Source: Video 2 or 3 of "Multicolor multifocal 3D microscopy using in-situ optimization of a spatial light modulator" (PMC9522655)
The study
The authors build a microscope in which a programmable grating splits the emitted light into nine subimages, so nine depths are recorded in one camera exposure, and test it in several colours.

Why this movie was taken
It is probably one channel of a test on a mixture of yellow-green and red 100 nm fluorescent particles, free in a thiodiethanol mixture between coverslips. Grey shows fluorescence in one channel. The nine subimages form a 3 by 3 grid showing the same field at different depths, set 500 nm apart, so one object can appear several times. Each field is about 27 µm wide. If the identification is right, exposure was 50 ms and one two-colour cycle about 400 ms. No clock or scale bar is visible.

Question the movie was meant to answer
What can be seen of fluorescent objects over time across the nine depths?

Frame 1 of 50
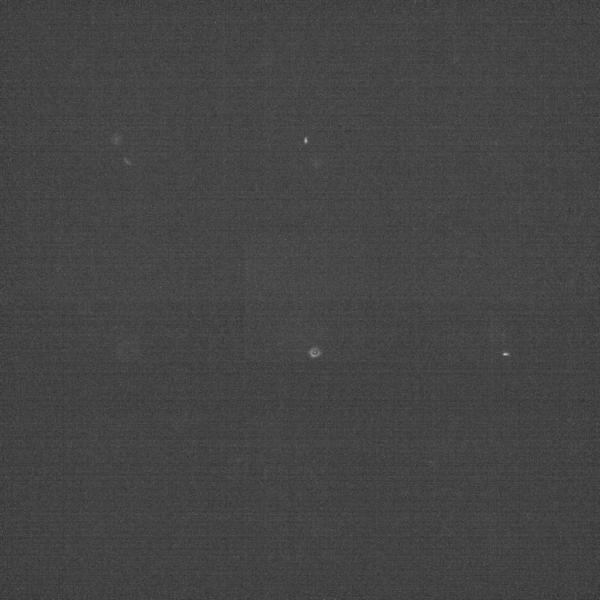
The system is probably not living: 100 nm fluorescent particles suspended in a thiodiethanol mixture. Such particles have no motor or metabolism. Solvent molecules striking them unevenly drive a random walk in all three dimensions, slowed by the viscosity of the medium. The experiment asks whether nine depths, captured in one exposure, can follow that walk as a particle drifts up or down as well as sideways.

Now the suspension is very sparse. Matching positions between subimages suggests perhaps only two particles, roughly 6 µm apart, seen repeatedly. One seems nearest focus in the top-centre plane, where it is compact, and is blurred in the top-left plane. The other seems sharpest in the middle-right plane and spreads into a ring in the central plane, the pattern of a small emitter out of focus, so the ring is no evidence of a cell or vesicle. They therefore probably sit at different depths.

The elongated spots are not good evidence for rod-shaped bacteria, because their long axes point away from the central subimage, as grating dispersion would produce; fixed beads in the same study's focus series show the same streaks and rings. No cell outline is visible. One frame cannot show whether the particles diffuse or are fixed.

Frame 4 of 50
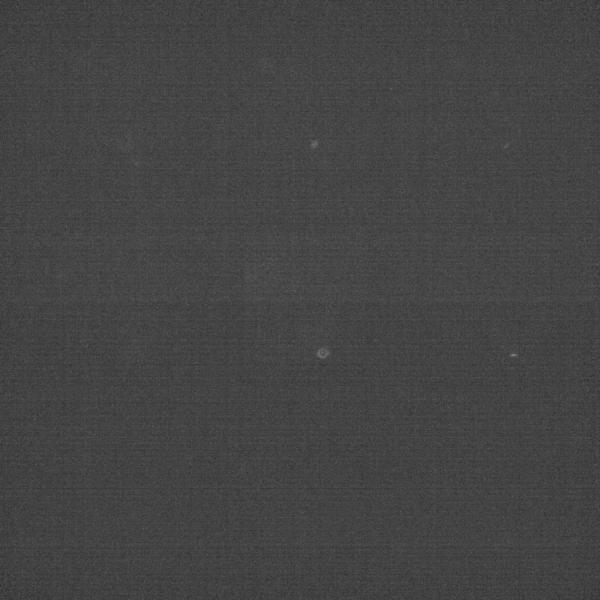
The particles are being carried along together, so flow of the medium or stage drift now dominates over the random walk I stressed earlier. The first shifts about 2.1 µm and the second about 1.7 µm on similar headings, in steps of similar length. At the presumed 400 ms cycle that is roughly 1.5 µm/s, whereas independent diffusers would rarely keep the same heading.

Diffusion probably adds to this. The first particle also moves about 0.6 µm toward the second across the drift, a plausible size for a 100 nm sphere in a viscous medium. It changes depth too: its compact spot in the top-centre plane turns diffuse by frame 4, as a faint copy appears at the matching place in the top-right plane. The second particle stays compact in the middle-right plane. Such unequal motion argues against fixed beads, though the relative shift is small.

The second particle dims in all its copies, so bleaching is likely, but a small depth change could contribute.

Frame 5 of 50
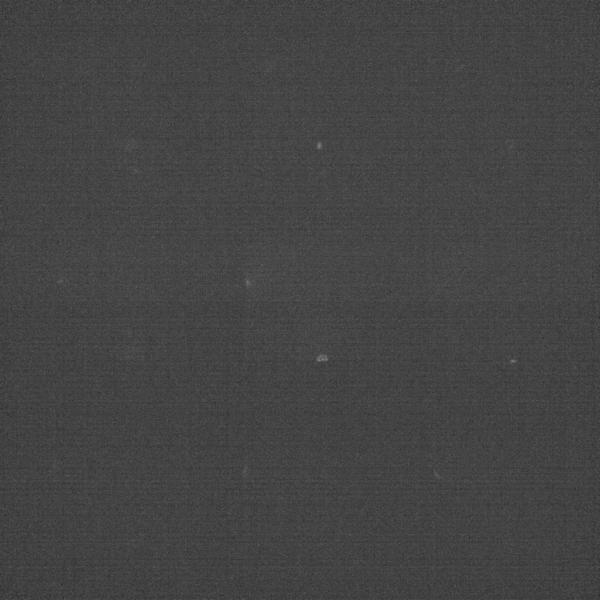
The particles now part ways, as expected if random solvent collisions drive each one separately. The first moves about 1.1 µm sideways, while the second moves a similar distance roughly at right angles to that, in both its central and middle-right copies. One step like this shows that diffusion is strong enough to hide a shared drift briefly, but does not rule the drift out.

The first particle also reverses in depth: it is compact again in the top-centre plane, fades in the top-right plane and returns as a blur in the top-left. That back-and-forth fits diffusion better than steady sinking or a focus ramp.

A probable third particle becomes visible at matching places in the central, middle-left, bottom-centre and bottom-right planes. It lies within about 1 µm of the side of the field that the drift comes from, with only faint haze there in frame 4, so it was probably just carried in across that edge rather than brought into focus.

The second particle's ring becomes a half-ring with a flat base exactly where the field's background glow ends. The bead is therefore probably moving out across that edge, which clips its image; it has not changed shape.

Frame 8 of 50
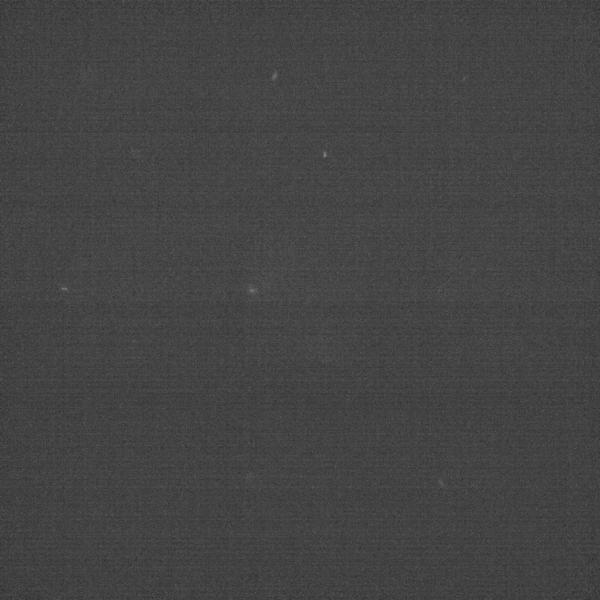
The medium or stage is carrying the particles along together, while diffusion separates them mainly in depth. The first and third particles shift about 2.3 and 2.0 µm in nearly the same direction, roughly 1.6 to 1.9 µm/s at the presumed cycle.

Their depths do not change together, which argues against a simple focus drift. The first particle stays compact in the top-centre plane, while a probable fourth particle sharpens from haze there, with a fainter match in the top-right plane. It was probably already nearby, out of focus. The third particle becomes clearer in the middle-left plane.

The second particle's central image thins to an upper sliver at frame 6 and is gone by frame 7, together with its middle-right copy. It has probably been carried out across the field edge that was clipping it at frame 5. No matching copy brightens in another plane, as a step in depth should produce, and bleaching would not cut the image along a straight line.

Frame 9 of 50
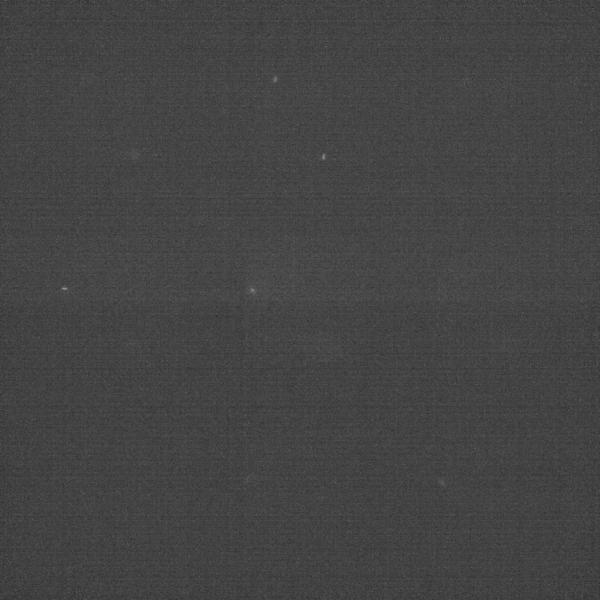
All three particles move little in this one step, small enough for diffusion alone, but that need not mean the shared transport has stopped. The third barely moves sideways (about 0.2 µm) in its middle-left and central copies, while the first and fourth shift about 0.6 to 0.7 µm in roughly the same direction. Random kicks against a steady drift could leave steps this short. A rigid stage shift should carry all three equally, so diffusion or depth-dependent flow must contribute. The first and fourth are both brightest in the top-centre plane, so slower or faster layers between the coverslips could explain their similar headings, but one step cannot separate that from chance.

The third particle becomes more compact in both the middle-left and central planes, probably after a small move in depth toward them. The fourth tightens in the top-centre plane as its top-right copy almost vanishes, consistent with a move away from that plane. The broad central-plane haze lines up with the first particle, so it is probably that bead's defocused light, not another object.

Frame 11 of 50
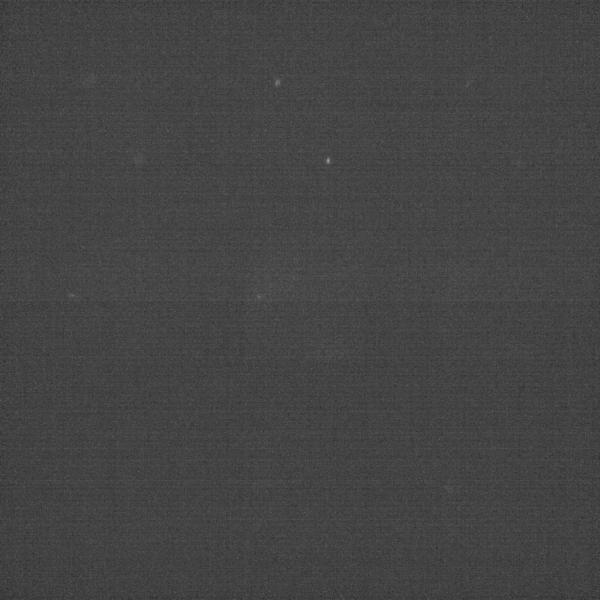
The particles keep one heading but cover unequal distances, so they are probably carried by flow or drift with each one's random walk added on top. Over two steps the third travels about 2.1 µm, the first about 1.3 µm and the fourth only about 0.9 µm. The particle that had hardly moved is now the fastest, as expected if its own diffusion had been cancelling the shared motion. The first and fourth are both brightest in the top-centre plane but move unequally, which weakens my suggestion that flow layers set each particle's speed.

The third particle dims in its middle-left and central copies, while its bottom-right copy strengthens briefly and then weakens. A depth shift could explain the first change; the later fading in all of them leaves bleaching possible. Lamp dimming is unlikely, because the first stays bright and the fourth regains its faint top-right copy, with a blur appearing in the top-left, probably through its own small change in depth.

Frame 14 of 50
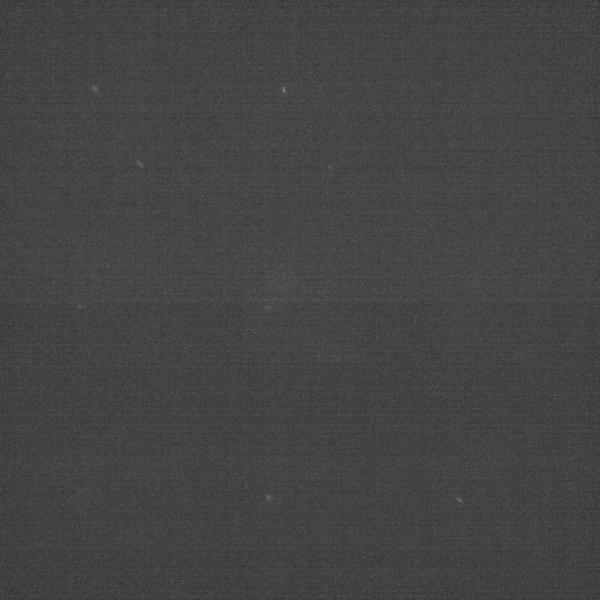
The first and fourth particles now change depth together while still being carried sideways. Each sharpens in the top-left plane as its top-right copy disappears; the first nearly fades from the top-centre plane, while the fourth stays compact there. Matching vertical steps could be chance in two diffusers, but axial flow, settling or slow focus drift now becomes plausible, a possibility I discounted at frame 8.

All three particles keep a broadly common heading over three steps: the third moves about 3.4 µm, the fourth 2.1 µm and the first 1.0 to 1.4 µm. The first and fourth have swapped rank since the last interval, as random kicks on a shared flow would produce. The third remains fastest, so slightly faster flow at its depth is possible.

The third particle's middle-left and central copies nearly vanish and then return, while its bottom-centre and bottom-right copies strengthen. That recovery weakens bleaching as the cause of its earlier fading; reversible depth movement fits better.

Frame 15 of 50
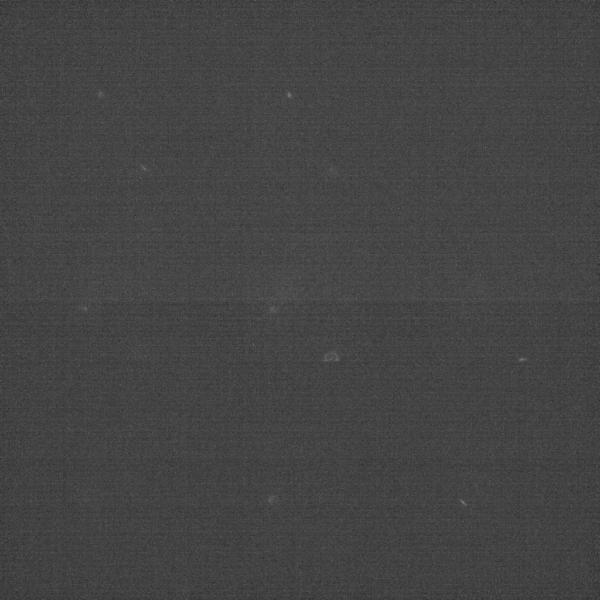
The first particle has probably stepped further in depth just as the shared drift brings it to the field edge. Its top-centre copy blurs while the top-left stays compact, and a bright half-ring in the central plane and a compact spot in the middle-right appear, both within about 0.5 µm of its matching position. This continues the move from top-centre toward top-left focus seen by frame 14, so the sudden light is probably that bead's own and not a new arrival. The half-ring's flat base lies where the field's background glow ends, as the second particle's did at frame 5, so the edge is clipping the image; the object itself has not changed shape.

The suspension is still carried along one common heading. The fourth particle moves about 1.6 µm, the third about 1.1 µm and the first about 0.9 µm. The third is no longer fastest, which weakens faster flow at its depth and favours random kicks. Its bottom-centre copy spreads into a faint arc while the bottom-right stays compact, consistent with a small depth change.

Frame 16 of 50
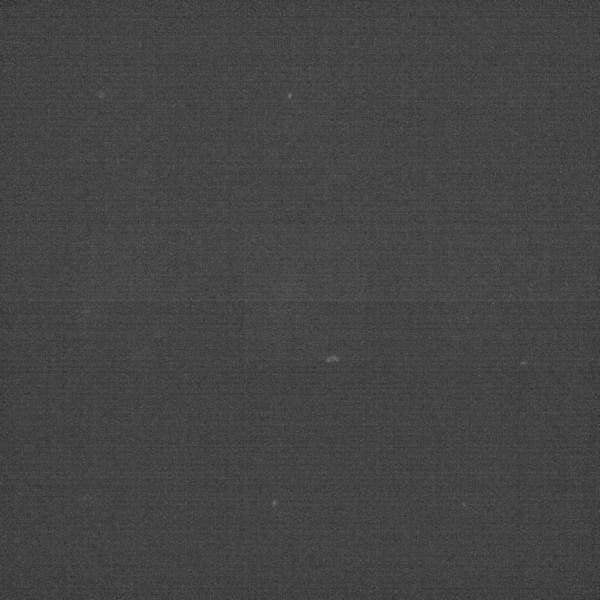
The third particle has probably stepped to another depth: its bottom-centre copy shrinks from an arc to a compact spot while its bottom-right, middle-left and central copies fade. The fourth stays compact in the top-centre plane and blurs in the top-left, so the two do not share an obvious focus shift. Sideways movement is small for the fourth (about 0.2 µm) and about 0.75 µm for the third.

The first particle fades from both top planes while its central arc and middle-right spot persist. It has probably moved on in depth toward those two planes, which also explains why it lacks the broad central haze seen while it was sharp in the top-centre plane.

The arc's upper rim advances along the shared heading while its lower edge barely moves, so the first particle is being carried out across the field edge, which takes a growing share of its image. Part of its loss from the top planes could also be this clipping.

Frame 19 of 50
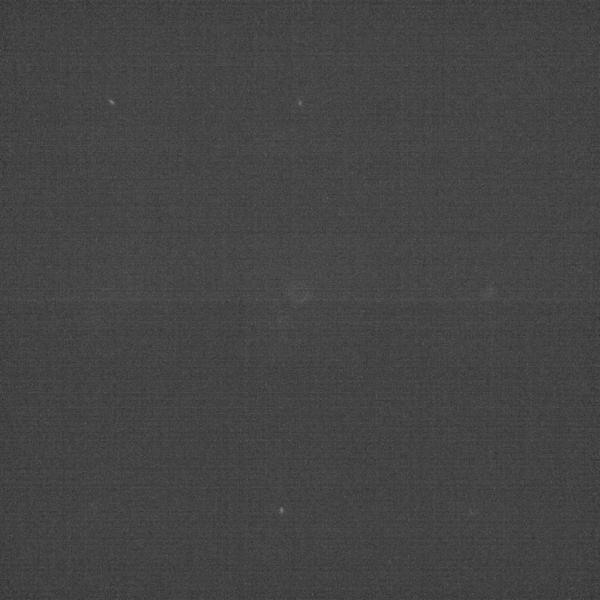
The suspension is still carried along one shared heading while each particle's depth wanders separately. Over three steps the fourth particle travels about 2.9 µm and the third about 2.2 µm. The fourth sharpens steadily in the top-left plane, as a faint ring clears at its matching place in the central plane and a blur appears in the middle-right. Both are probably its own defocused light. The third instead goes back and forth: it strengthens in the bottom-right, middle-left and central planes at frame 17, then returns to a compact spot in the bottom-centre. A common focus drift cannot explain both histories, but diffusion can.

Near the field edge, faint spots return in both top planes at frame 17 as the clipped arc and its middle-right partner fade. Their matching positions suggest that the first particle is stepping back in depth as the edge cuts it off. All its copies are lost by frame 18, consistent with transport out of the field.

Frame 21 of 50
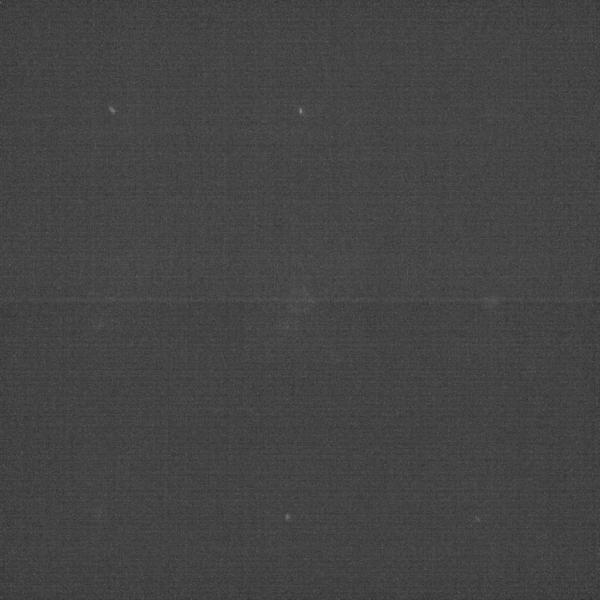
The two remaining particles are still being carried along together, but solvent collisions push them apart within a single cycle. In the first step the third and fourth each move about 1.1 µm with nearly the same heading, although they lie at different depths. That favours a shared flow or stage drift over diffusion alone. In the next step the fourth continues about 0.7 µm on a roughly similar heading, while the third veers largely sideways by about 1.1 µm, as a random kick on top of the shared motion would produce.

The third probably also changes depth again: its bottom-centre copy broadens slightly at frame 20 as its central and middle-left copies reappear, repeating its frame 17 excursion. The fourth blurs in the top-centre plane, then becomes compact again, while its central ring softens to haze. This probably pauses the steady depth change I described at frame 19, and its recovered brightness argues against substantial bleaching over this interval.

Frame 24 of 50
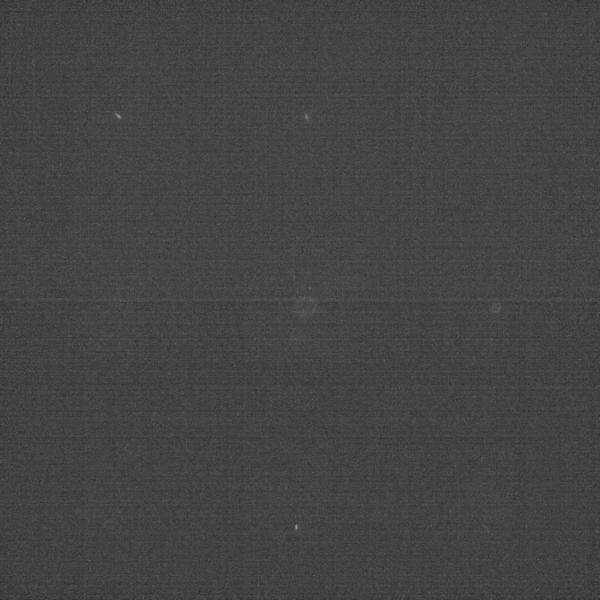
The fourth particle wanders in depth and comes back, while the shared flow or stage drift carries both particles sideways. At frames 22 and 23 it dims in the top-centre plane as its middle-right blur tightens to a compact spot and its central ring shrinks. At frame 24 the top-centre copy recovers and the other two spread again. These opposite changes strengthen the case that the rings are this bead's defocused light, and they argue against bleaching.

The third particle probably moves away from its neighbouring planes: its bottom-right, middle-left and central copies fade by frame 22 and do not clearly return, while it stays compact in the bottom-centre. A shared focus shift could explain both initial changes but not the fourth's lone reversal, so the trend I called steady now looks like part of a random walk.

Sideways, the third moves about 2.9 µm in nearly even steps. The fourth covers only 1.9 µm, nearly stalling between frames 22 and 23, probably as diffusion opposes the drift.

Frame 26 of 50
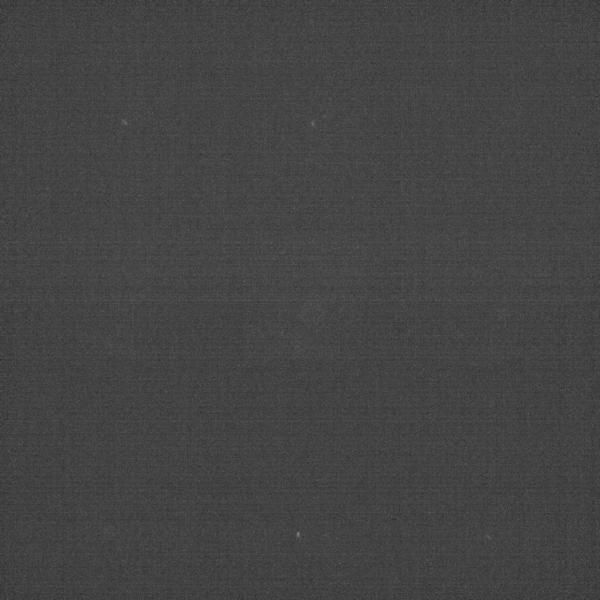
The fourth particle loses signal across all its visible copies while the shared transport continues, so a depth step alone no longer explains it easily. It dims in both top planes, while its central ring and middle-right blur sink to faint haze by frame 26. At frames 22 to 24 light lost from one plane was offset in others, but here no matching copy brightens. Bleaching therefore becomes more plausible than I allowed at frame 24, although a move beyond the best-sampled depths remains possible. A fading lamp is unlikely, since the third stays bright in the bottom-centre plane.

The third's bottom-right copy sharpens to a faint spot by frame 26, consistent with a small random step back toward that plane.

Sideways, both cover about 1.7 to 2.0 µm. They first head in clearly different directions, by about 0.6 to 0.8 µm each, then move in similar directions, as random kicks on a common flow or stage drift would produce.

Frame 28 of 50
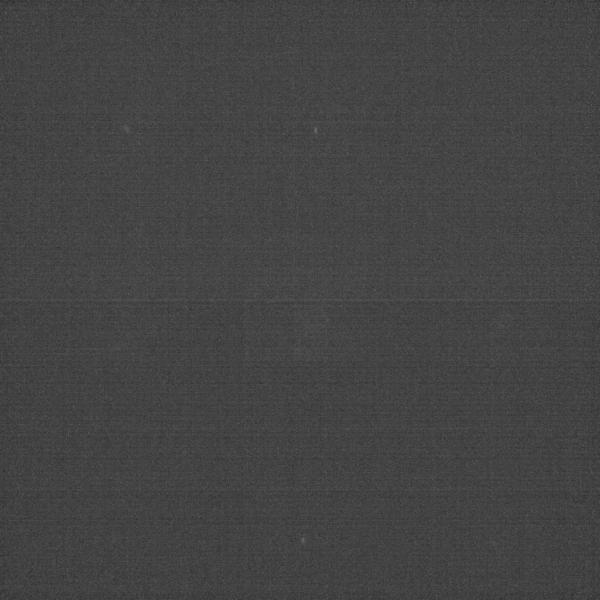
The shared flow or stage drift still carries both remaining particles, each about 1.6 µm along a similar heading, with diffusion making the individual steps uneven. The third advances in two nearly equal steps of about 0.8 µm. The fourth moves little at first (about 0.4 µm) and then jumps about 1.3 µm, as random kicks against and then along the flow would produce.

The fourth probably makes another small depth excursion. At frame 27 its central haze and middle-right blur strengthen slightly; by frame 28 they spread and weaken while its top-centre copy becomes brighter and more compact. That partial recovery weakens the bleaching explanation I favoured at frame 26, although these faint changes lie close to the noise and some bleaching could remain.

The third loses its bottom-right copy, and its bottom-centre copy then dims by frame 28. With no matching copy clearly brightening, a depth step and bleaching are both possible. The fourth's simultaneous recovery argues against lamp dimming.

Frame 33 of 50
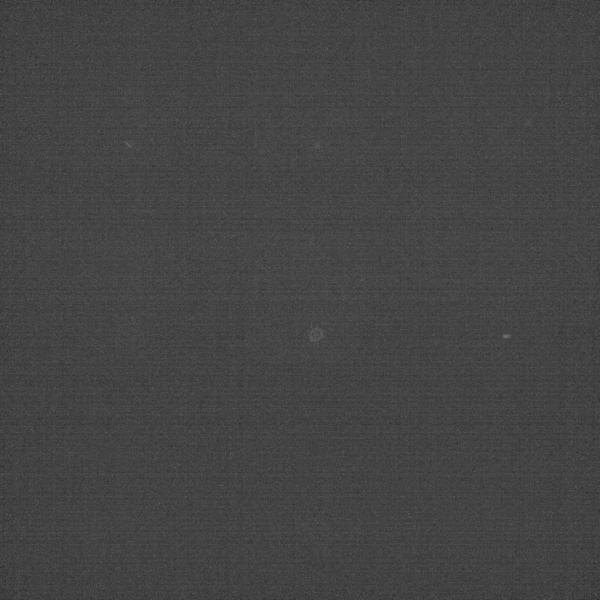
The fourth particle probably makes its largest depth excursion so far while being carried sideways, and the third drops out of view. The fourth's light passes between planes: its top-centre copy weakens as the top-left sharpens at frames 30 and 31. By frame 33 the top-left has faded, the middle-right is compact and the central haze has contracted to a small ring. In the plane order shown by the study's fixed-bead focus series this is a move of one to two planes, up to about 1 µm at the stated spacing, plausible for diffusion over about 2 s. All its copies dim at frame 32, but the bright middle-right recovery argues against lasting bleaching.

The third dims at frame 29, is barely detectable at frame 30 and is then lost, with no clear matching copy. At frame 30 it lies only about 1 µm from the field edge that clipped the first and second, and is heading for it, so it was probably carried out. Its dimming began before that, so a depth change or bleaching probably contributed.

Sideways, the fourth travels about 3.3 µm along roughly the earlier heading, with a short step between frames 29 and 30. With one particle left, shared transport can no longer be tested.

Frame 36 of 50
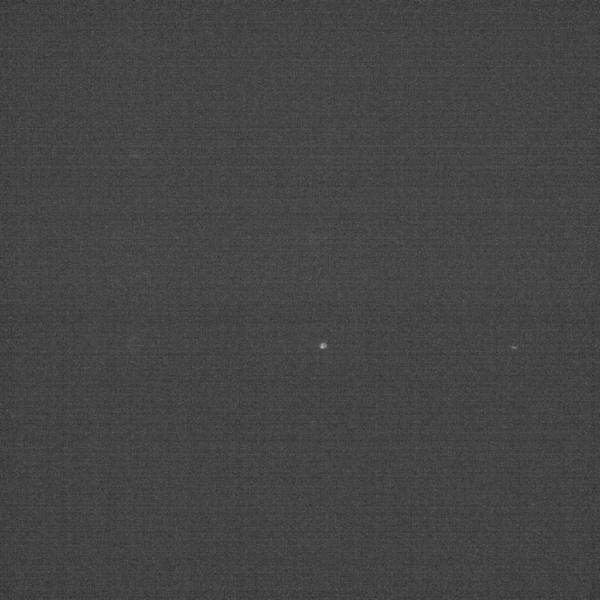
The fourth particle continues its depth excursion in the direction seen by frame 33, while its sideways transport goes on. Its central ring contracts to a small disc at frame 34 and a bright, compact spot by frames 35 and 36. Meanwhile its top-row copies fade, its middle-right spot weakens, and faint haze appears at the matching middle-left position. This handover follows the consecutive plane order, and suggests about another plane of depth, or roughly two and a half planes since frame 28: perhaps 1.3 µm at the stated spacing.

Diffusion could cover that in about 3 s, but the steady direction leaves settling, axial flow or focus drift possible. Without another particle, these cannot be separated. The strong central copy argues against substantial bleaching, although subimages may differ in brightness.

Sideways, the particle moves about 3.0 µm in fairly even steps of 1.0 to 1.2 µm, its heading turning in the last step. Flow or stage drift probably still carries it, with random kicks superimposed. The third particle does not return.

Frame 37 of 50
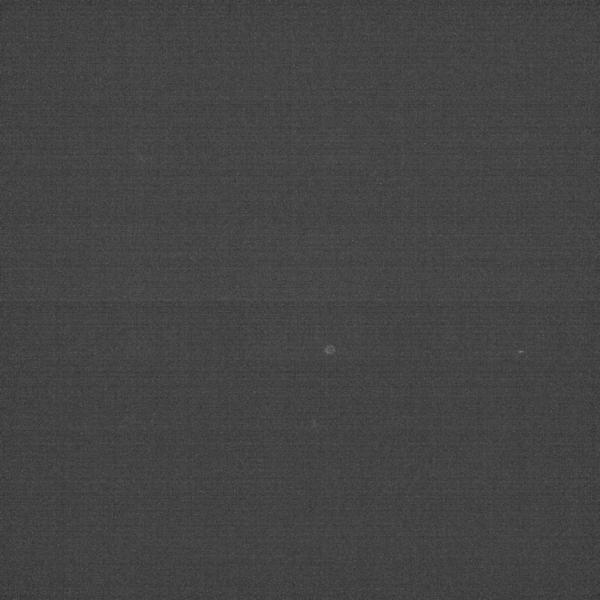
The fourth particle has probably reversed its depth excursion, as random solvent collisions would allow. Its bright central spot spreads into a dim ring, while the middle-right copy stays compact, the faint middle-left haze disappears and a weak blur persists at the matching top-left position. This retraces the planes it passed through by frame 34, perhaps by a few tenths of a micrometre. The reversal weakens steady settling or a one-way focus ramp, though fluctuating focus or axial flow remains possible. Light spread over the ring explains much of the central dimming, so bleaching is not required.

Sideways, it moves about 1.5 µm, a larger step than the preceding few, probably a random kick added to the flow or drift.

A faint spot at the edge of the bottom-centre field is slightly clearer. It lies on the side that the drift comes from, so it could be another particle being carried in, but it is close to the noise and cannot yet test shared transport.

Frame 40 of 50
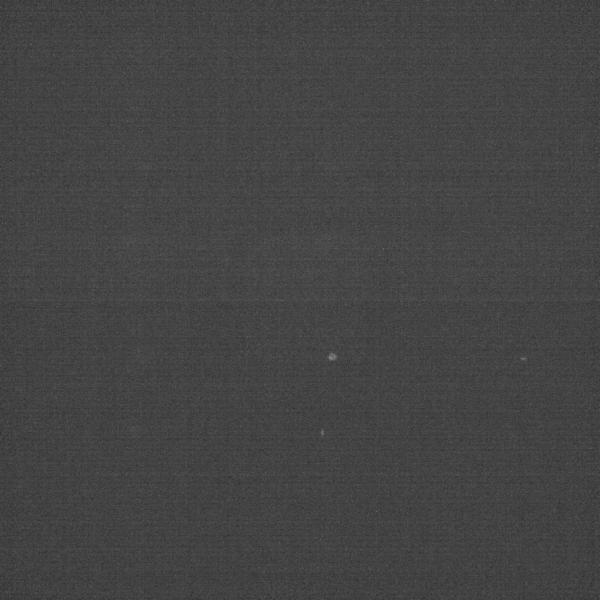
The medium or stage is probably still carrying the suspension, and a second particle again lets this be tested. The faint spot I doubted at frame 37 brightens in the bottom-centre plane, with weak haze at some matching positions, so it is a real bead. It starts at the edge the drift comes from, on the opposite side from where the third was lost while heading out, so it is probably a fifth bead carried in. It moves about 2.6 µm and the fourth about 1.6 µm on broadly similar headings. Both move little in the last step, as random kicks against a steady drift could produce.

The fourth's depth reversal lasts only one more step. At frame 38 its central ring widens and dims as the top-left spot sharpens and a faint top-centre copy appears. The ring then contracts to a bright, compact spot by frames 39 and 40 as the top copies vanish. The other bead shows no matching back-and-forth, which favours diffusion over a shared focus fluctuation, though its early signal is weak. The fourth's brightness recovery again argues against substantial bleaching.

